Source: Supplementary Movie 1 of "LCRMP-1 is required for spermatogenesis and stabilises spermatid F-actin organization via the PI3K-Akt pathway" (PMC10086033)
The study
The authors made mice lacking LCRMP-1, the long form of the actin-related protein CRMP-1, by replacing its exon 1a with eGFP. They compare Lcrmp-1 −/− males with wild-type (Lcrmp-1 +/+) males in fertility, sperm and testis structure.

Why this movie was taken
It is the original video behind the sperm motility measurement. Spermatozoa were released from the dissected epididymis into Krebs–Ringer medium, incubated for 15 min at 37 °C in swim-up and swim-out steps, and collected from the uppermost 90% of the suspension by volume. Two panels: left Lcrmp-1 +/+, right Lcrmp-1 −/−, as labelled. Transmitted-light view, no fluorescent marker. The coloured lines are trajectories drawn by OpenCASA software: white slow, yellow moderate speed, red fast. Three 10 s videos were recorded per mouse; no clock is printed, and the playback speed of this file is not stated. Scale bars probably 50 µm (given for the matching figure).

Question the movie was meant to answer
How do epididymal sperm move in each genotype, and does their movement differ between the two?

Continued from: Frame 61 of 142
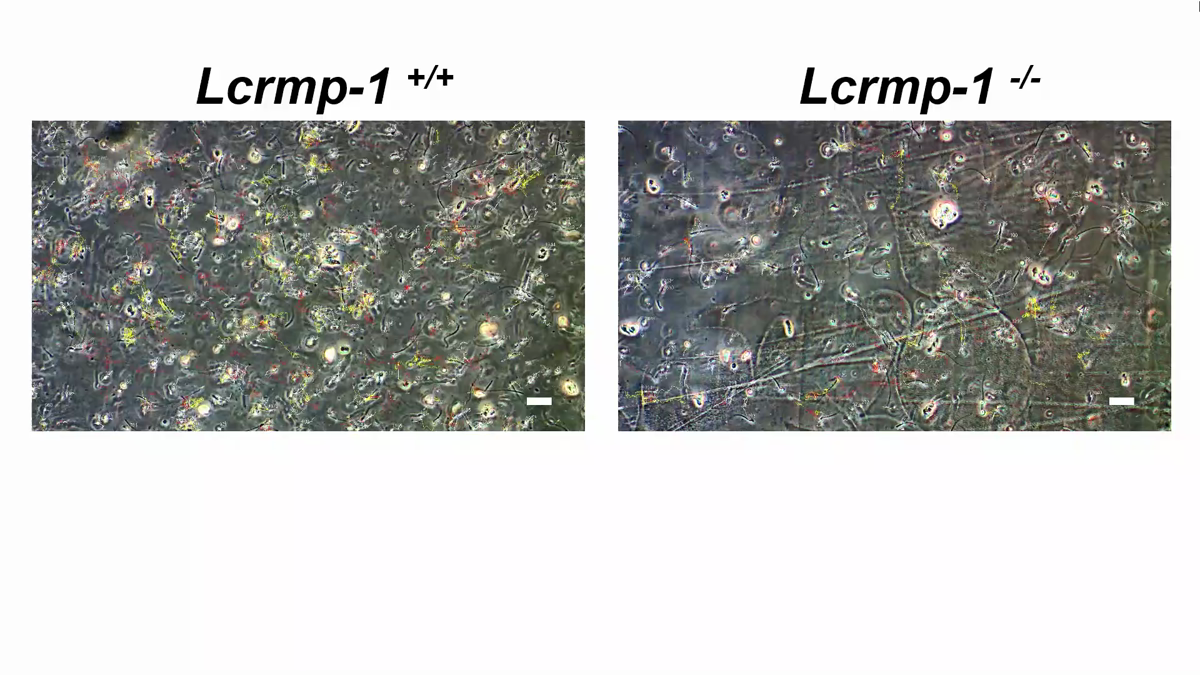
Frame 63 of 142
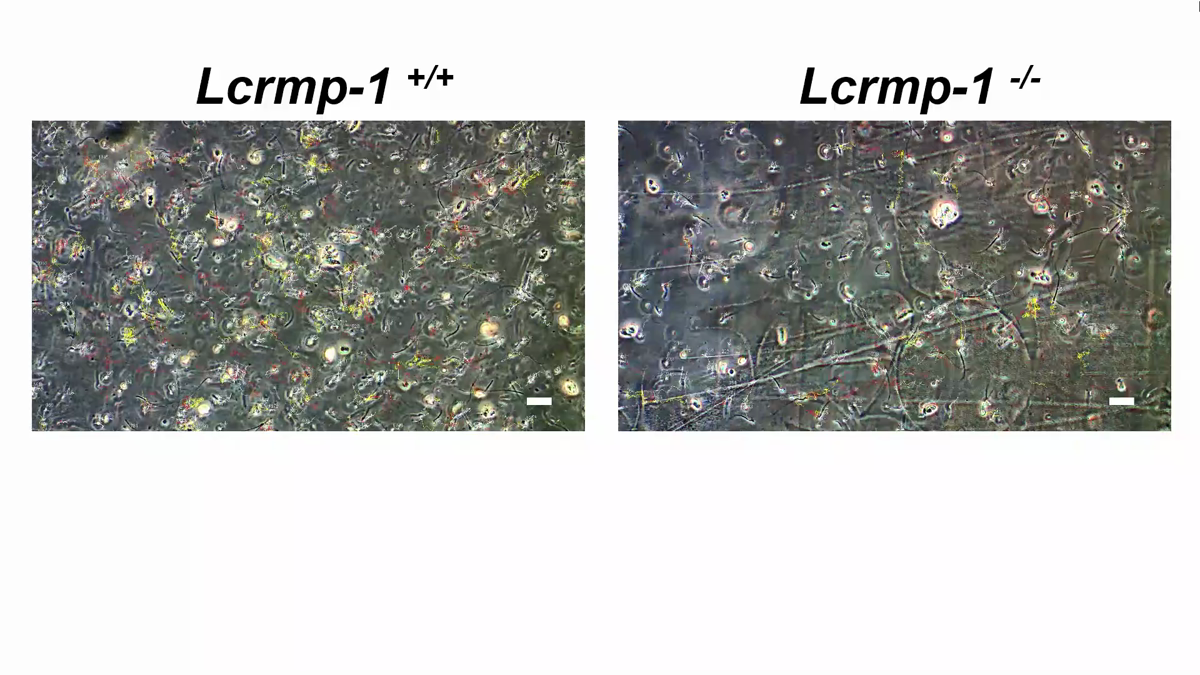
The knockout clip jumps back to an earlier moment, so its sperm have not really moved this far. At frame 63 the sperm that had reached the upper end of the straight track is at its foot again, and the leftward swimmer is back on the right. A few loose round or oval bodies shift roughly 10–25 µm, if the bar is 50 µm, against the direction in which they had slowly drifted before. The largest round body, many attached-looking sperm and the fibres stay put. The whole arrangement now closely resembles the first frame. Neither a current nor flagellar thrust would return every cell to its earlier place in one step, so this is a restart of the clip, like the wild-type jump at frame 35.

The knockout movement seen up to now was therefore one continuous stretch of swimming, and it will not count twice if it is repeated. Wild-type cells continue their ordinary small changes. The jump measures neither dynein activity nor a genotype difference.

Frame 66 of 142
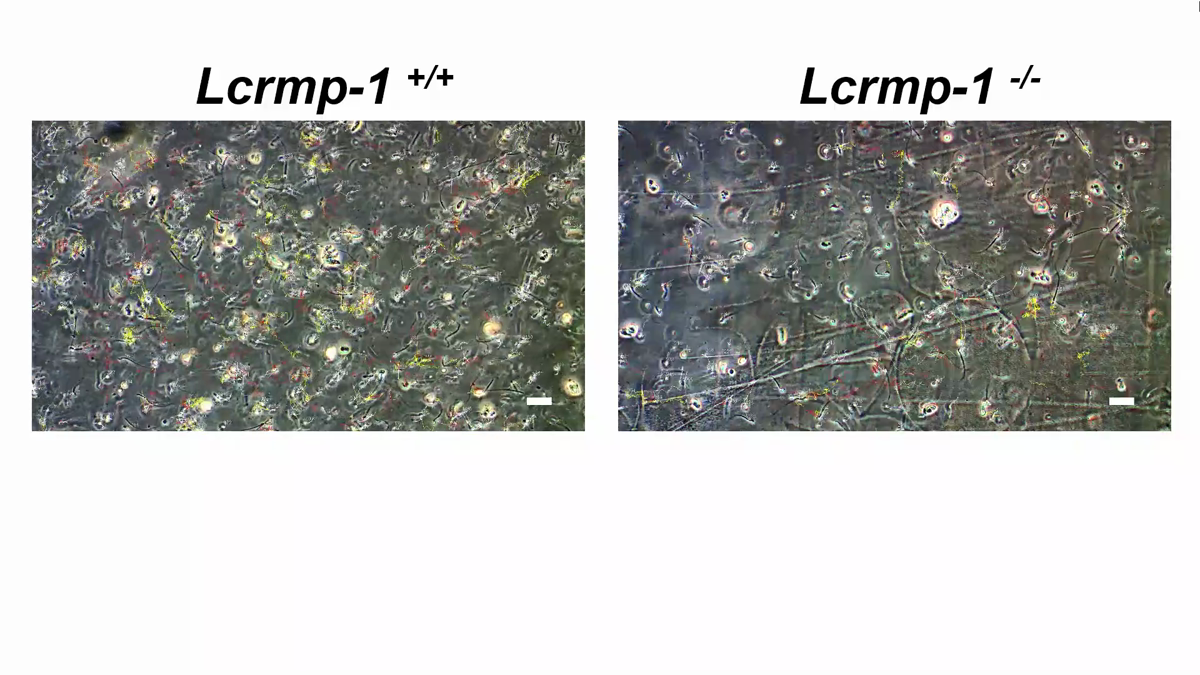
Wild-type sperm rearrange more than usual at frame 65, while no current carries the field as a whole. In that step swimming cells are replaced across the field to about the extent normally reached in a dozen frames, yet nearly all other round bodies hold their places, so a short stretch of recording was probably skipped. The exception is the touching pair of round bodies left of centre, which moves by roughly 25 µm, if the bar is 50 µm, toward a third body and stays close to it at frame 66. Cells without a beating tail can be pushed by flagella striking or stirring around them, and passive rolling could look the same. Small heads and tails around them go on changing at frame 66, as expected from swimming cells.

Knockout cells stay where the restart at frame 63 left them. The picture is nearly held, so this brief stillness does not establish a knockout motility defect.

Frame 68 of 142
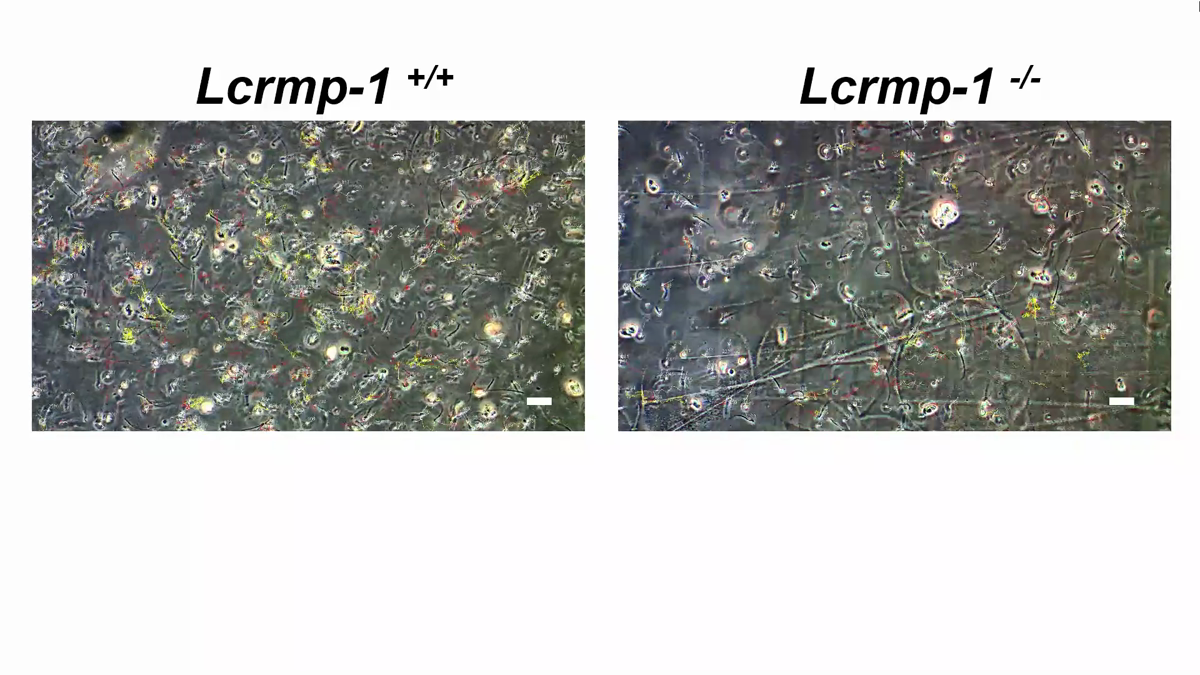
Wild-type sperm keep swimming over these two steps: scattered heads and tails change place, and one of the round bodies in the cluster left of centre is displaced by roughly another 10 µm, while most other round bodies stay put. Knockout heads, tails and round bodies lose fine detail together at frame 67 and regain it at frame 68 in the same places. Separate flagella would not fade and return in unison, so this is picture refresh, not beating.

The knockout tracks show two kinds of behaviour. The moderate-speed track near the upper middle runs fairly straight for roughly 100 µm, if the bar is 50 µm, with small side-to-side steps. A head rocking with each tail bend while the cell advances leaves such a path, and the sperm seen climbing it in the first pass now waits at its foot. Another track, right of centre, stays a compact tangle, as expected from a cell beating in place. Neither path tells us what fraction of knockout sperm swims.

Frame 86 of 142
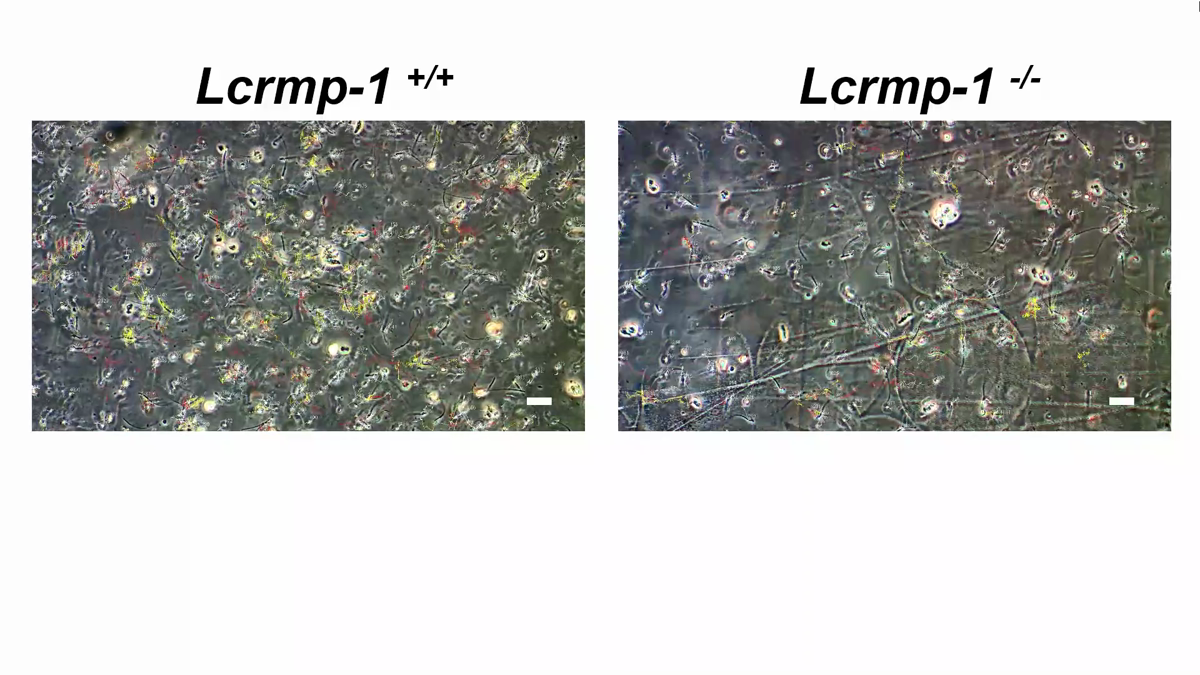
Sperm of both genotypes swim over these 18 frames. Wild-type cells pass in unrelated directions between round bodies that mostly stay put, the clearest of them travelling more than 50 µm, so flagella and not a current move them. The round bodies left of centre stay close together, and many rod-like or curved sperm lie still among the swimmers, probably stuck or inactive.

In the knockout, the sperm at the foot of the straight track now climbs about 40 µm along it, repeating the movement of the first pass, while its neighbour moves left above. A third crosses the lower part of the field to the right, at about 4–5 µm per frame, too fast and too far for the slow drift of passive cells. One sperm to the right of the compact moderate-speed tangle keeps its head in place while its tail swings slowly to a new direction, as a tethered cell would, although a pushed, passive tail could look the same. Most other knockout cells hardly move, and fewer are seen swimming than in the wild type.

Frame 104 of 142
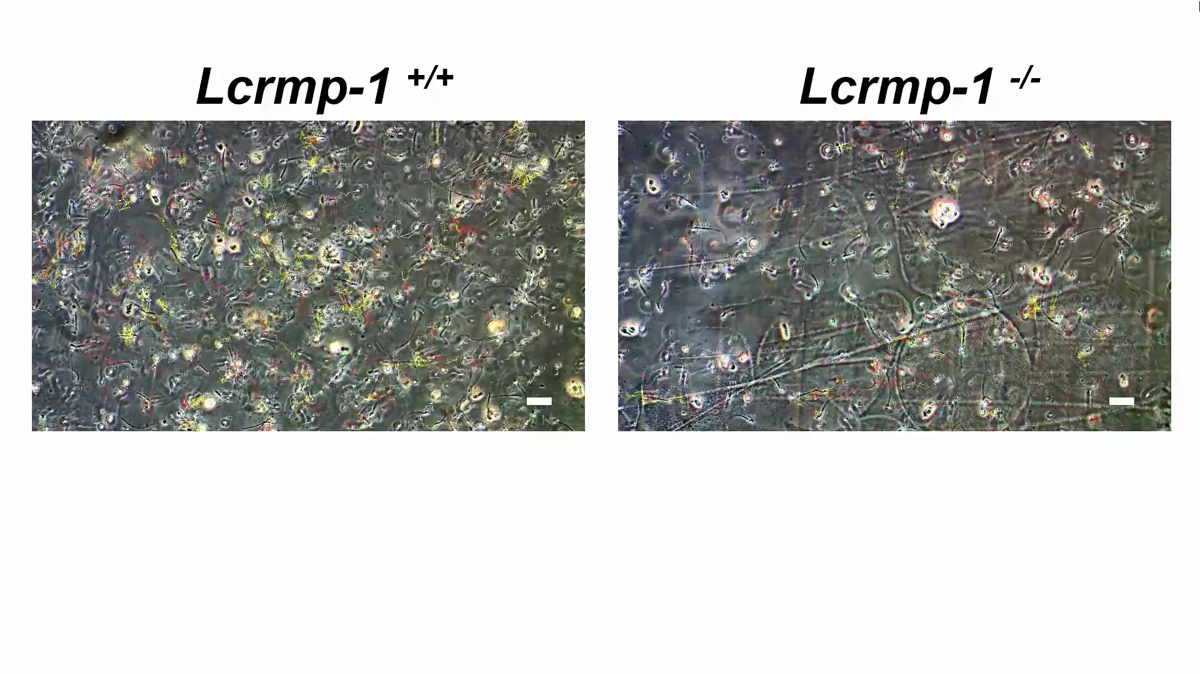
A wild-type sperm swims away with its flagellar beat in view. In mid-field it emerges from a cluster and advances about 65 µm from frame 86 to 97, its tail curving one way, straightening and curving the other within a few frames. Alternating sliding by dynein on the two sides of the axoneme makes such bends and pushes the cell forward. Another wild-type sperm, lower in the field, travels more than 100 µm past round bodies that stay put, at about 8 µm per frame. Not all are active: many rod-like sperm stay in place, and a curved flagellum right of centre keeps its bend while others swim around it, so it is probably stuck or inactive.

In the knockout, the sperm on the straight upper-middle track advances about another 50 µm, its head rocking across the path, and nears the upper end. It is therefore a progressive swimmer, at about 2–3 µm per frame, though slower than the two wild-type cells. Most other knockout cells remain in place. A few chosen cells cannot show whether the genotypes differ in speed or motile fraction.

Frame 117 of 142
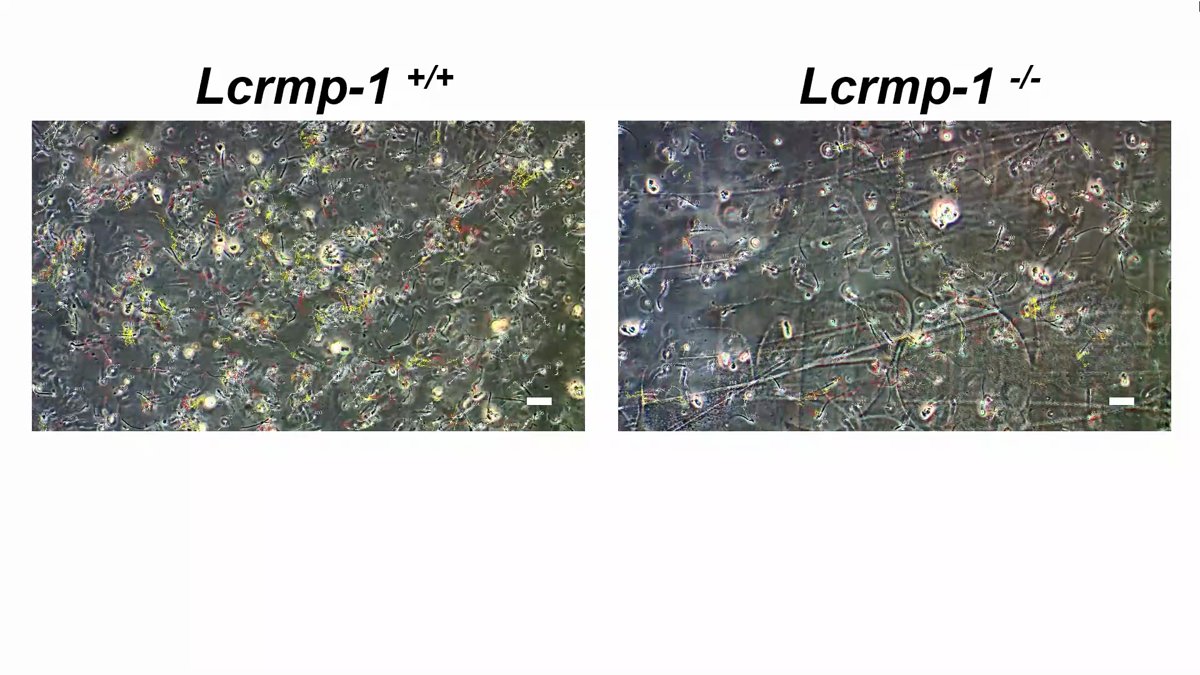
Wild-type sperm go on swimming among stationary neighbours. Over these 13 frames several cells with curving tails cross the left part of the field, one of them apparently covering about 80 µm in six frames, while the large round bodies, including the touching pair, and many rod-like sperm stay put. Cells moving at such different speeds and in different directions are driven by their own flagella, and the sample clearly mixes vigorous, held and inactive sperm.

In the knockout, the sperm on the straight upper-middle track completes its climb, moving roughly another 20 µm to the upper end. In the lower right another keeps going rightward for about 60 µm, close to a round body that barely moves. Some knockout sperm can therefore keep swimming progressively without LCRMP-1. Most others keep their places, and fewer sperm are seen moving than in the wild type. Because the field also holds fewer cells, the motile fraction cannot be read from these frames.

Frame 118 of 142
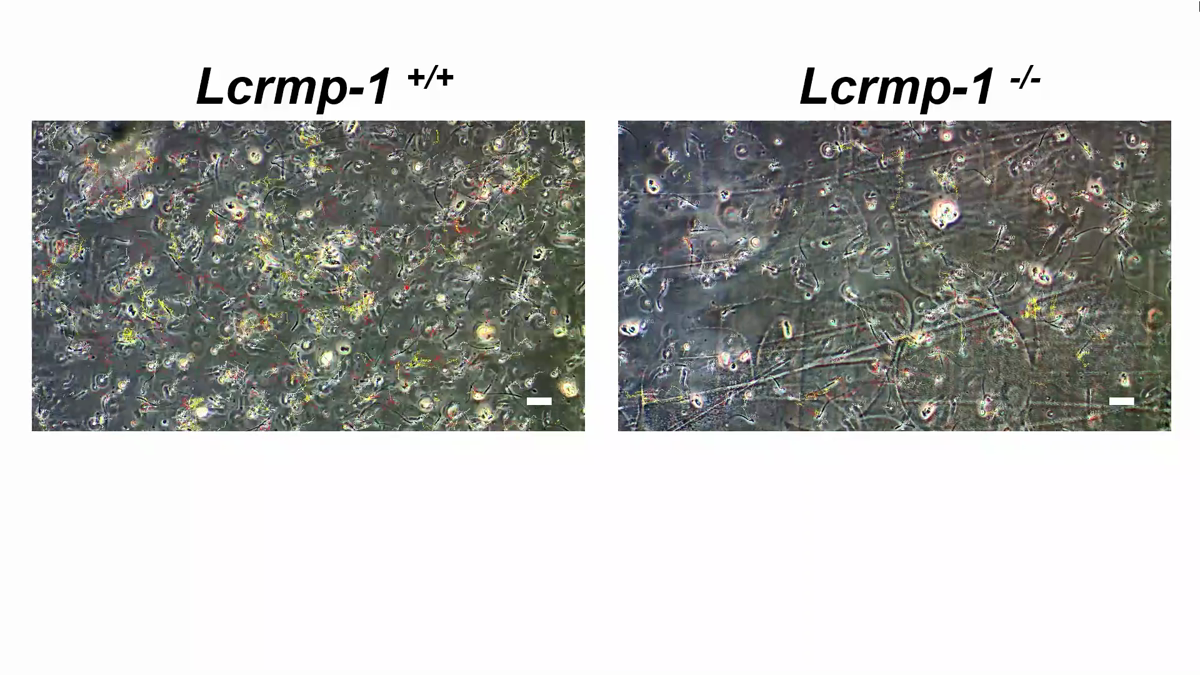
The wild-type clip restarts, so the change across the field is not swimming. Within one frame most head-and-tail outlines are replaced, and several round bodies without a beating tail shift roughly 25–35 µm, if the bar is 50 µm, mostly in one direction and opposite to their slow drift since frame 39. The largest body and some others hold their places. The cells now lie almost exactly where they did around frames 36–41, as a second return to the same starting moment requires. The loose bodies' shift therefore gives back the drift of a whole pass: a slow flow, or shared stirring, had carried them this far past attached neighbours while sperm swam many times farther.

The curved flagellum right of centre leaves its old place only because the clip has gone back. It kept its bend while nearby sperm moved, so it still reads as stuck or inactive.

Knockout sperm continue without a break, and both sets of tracks keep their sites. Only the wild-type clip jumped, so this is not a genotype difference.

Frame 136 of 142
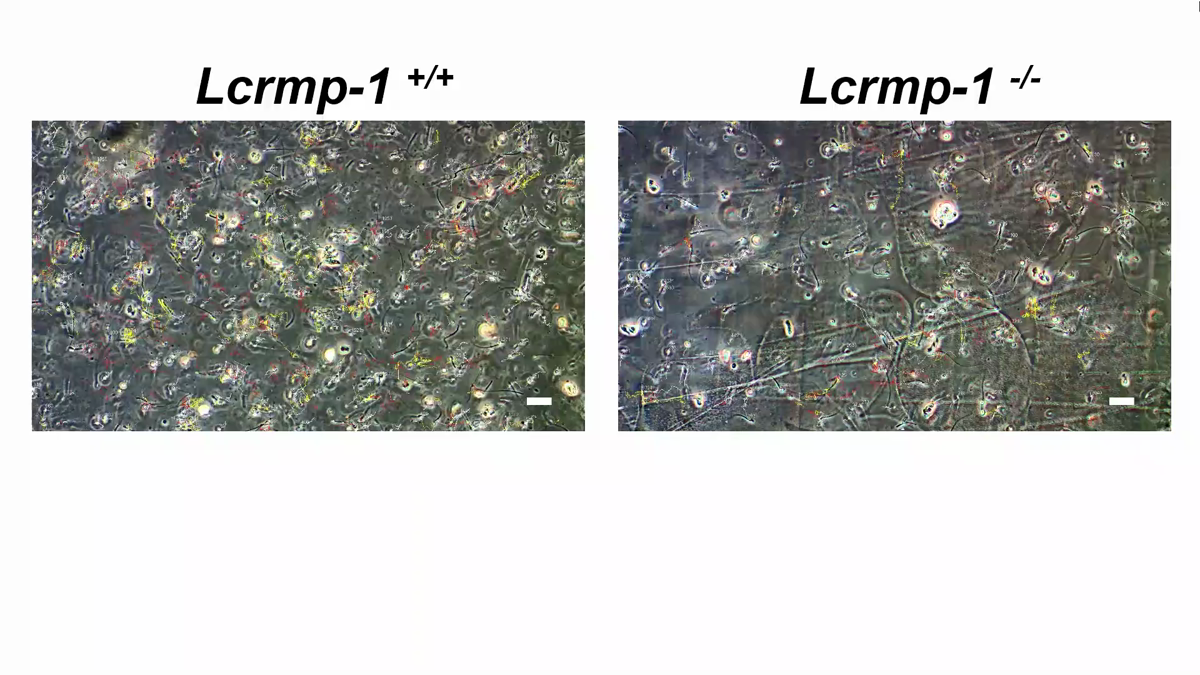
Wild-type sperm swim on from the restarted moment, repeating what they did after frame 41. Over these 18 frames single heads and curved tails pass in unrelated directions between stationary neighbours. Several loose round bodies creep about 7 µm in a shared direction, among them a bright one below the centre, while most others hold still, so the slow drift returns as well. Because these are the same cells at the same moments, the repeat adds no new evidence of motility.

In the knockout, the sperm that climbed the straight track remains at its upper end, where only its head and tail shift, as if it had been caught there or had turned out of the plane of view. The leftward swimmer above goes on toward the left and meets an attached-looking cell. Other knockout sperm mostly hold their places, with a few still moving lower in the field. Fewer are seen swimming than in the wild type, but lower density still prevents a firm comparison of fractions.

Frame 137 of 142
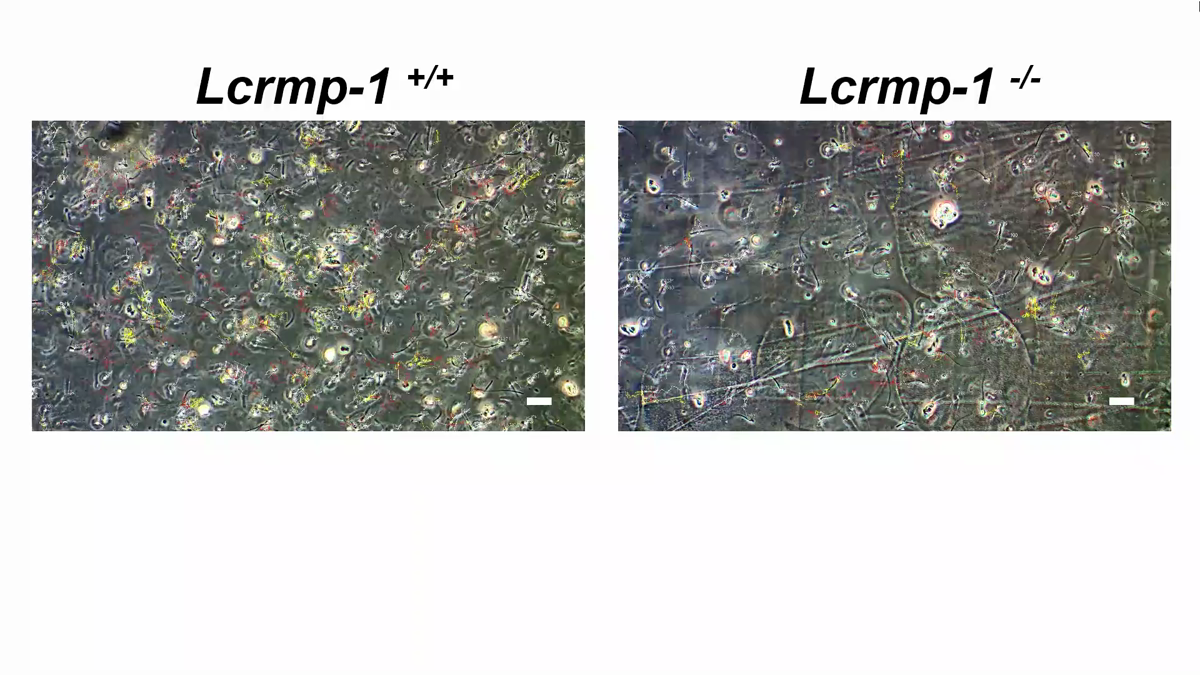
Wild-type sperm make only small changes over this step, as swimming cells should in one frame. Right of the middle one long flagellum takes a new line, while the round bodies and the darker, curved flagella keep their places and bends. Change in one cell beside unchanged neighbours fits a tail moved by its own dynein; a loss of picture detail would blur them all together. Some fine marks between cells are the software's numbers, not sperm, so they should not be read as cells.

The knockout picture is simply repeated from the frame before, so its stillness says nothing about motility. One frame is also too short to show the slow drift of loose cells.

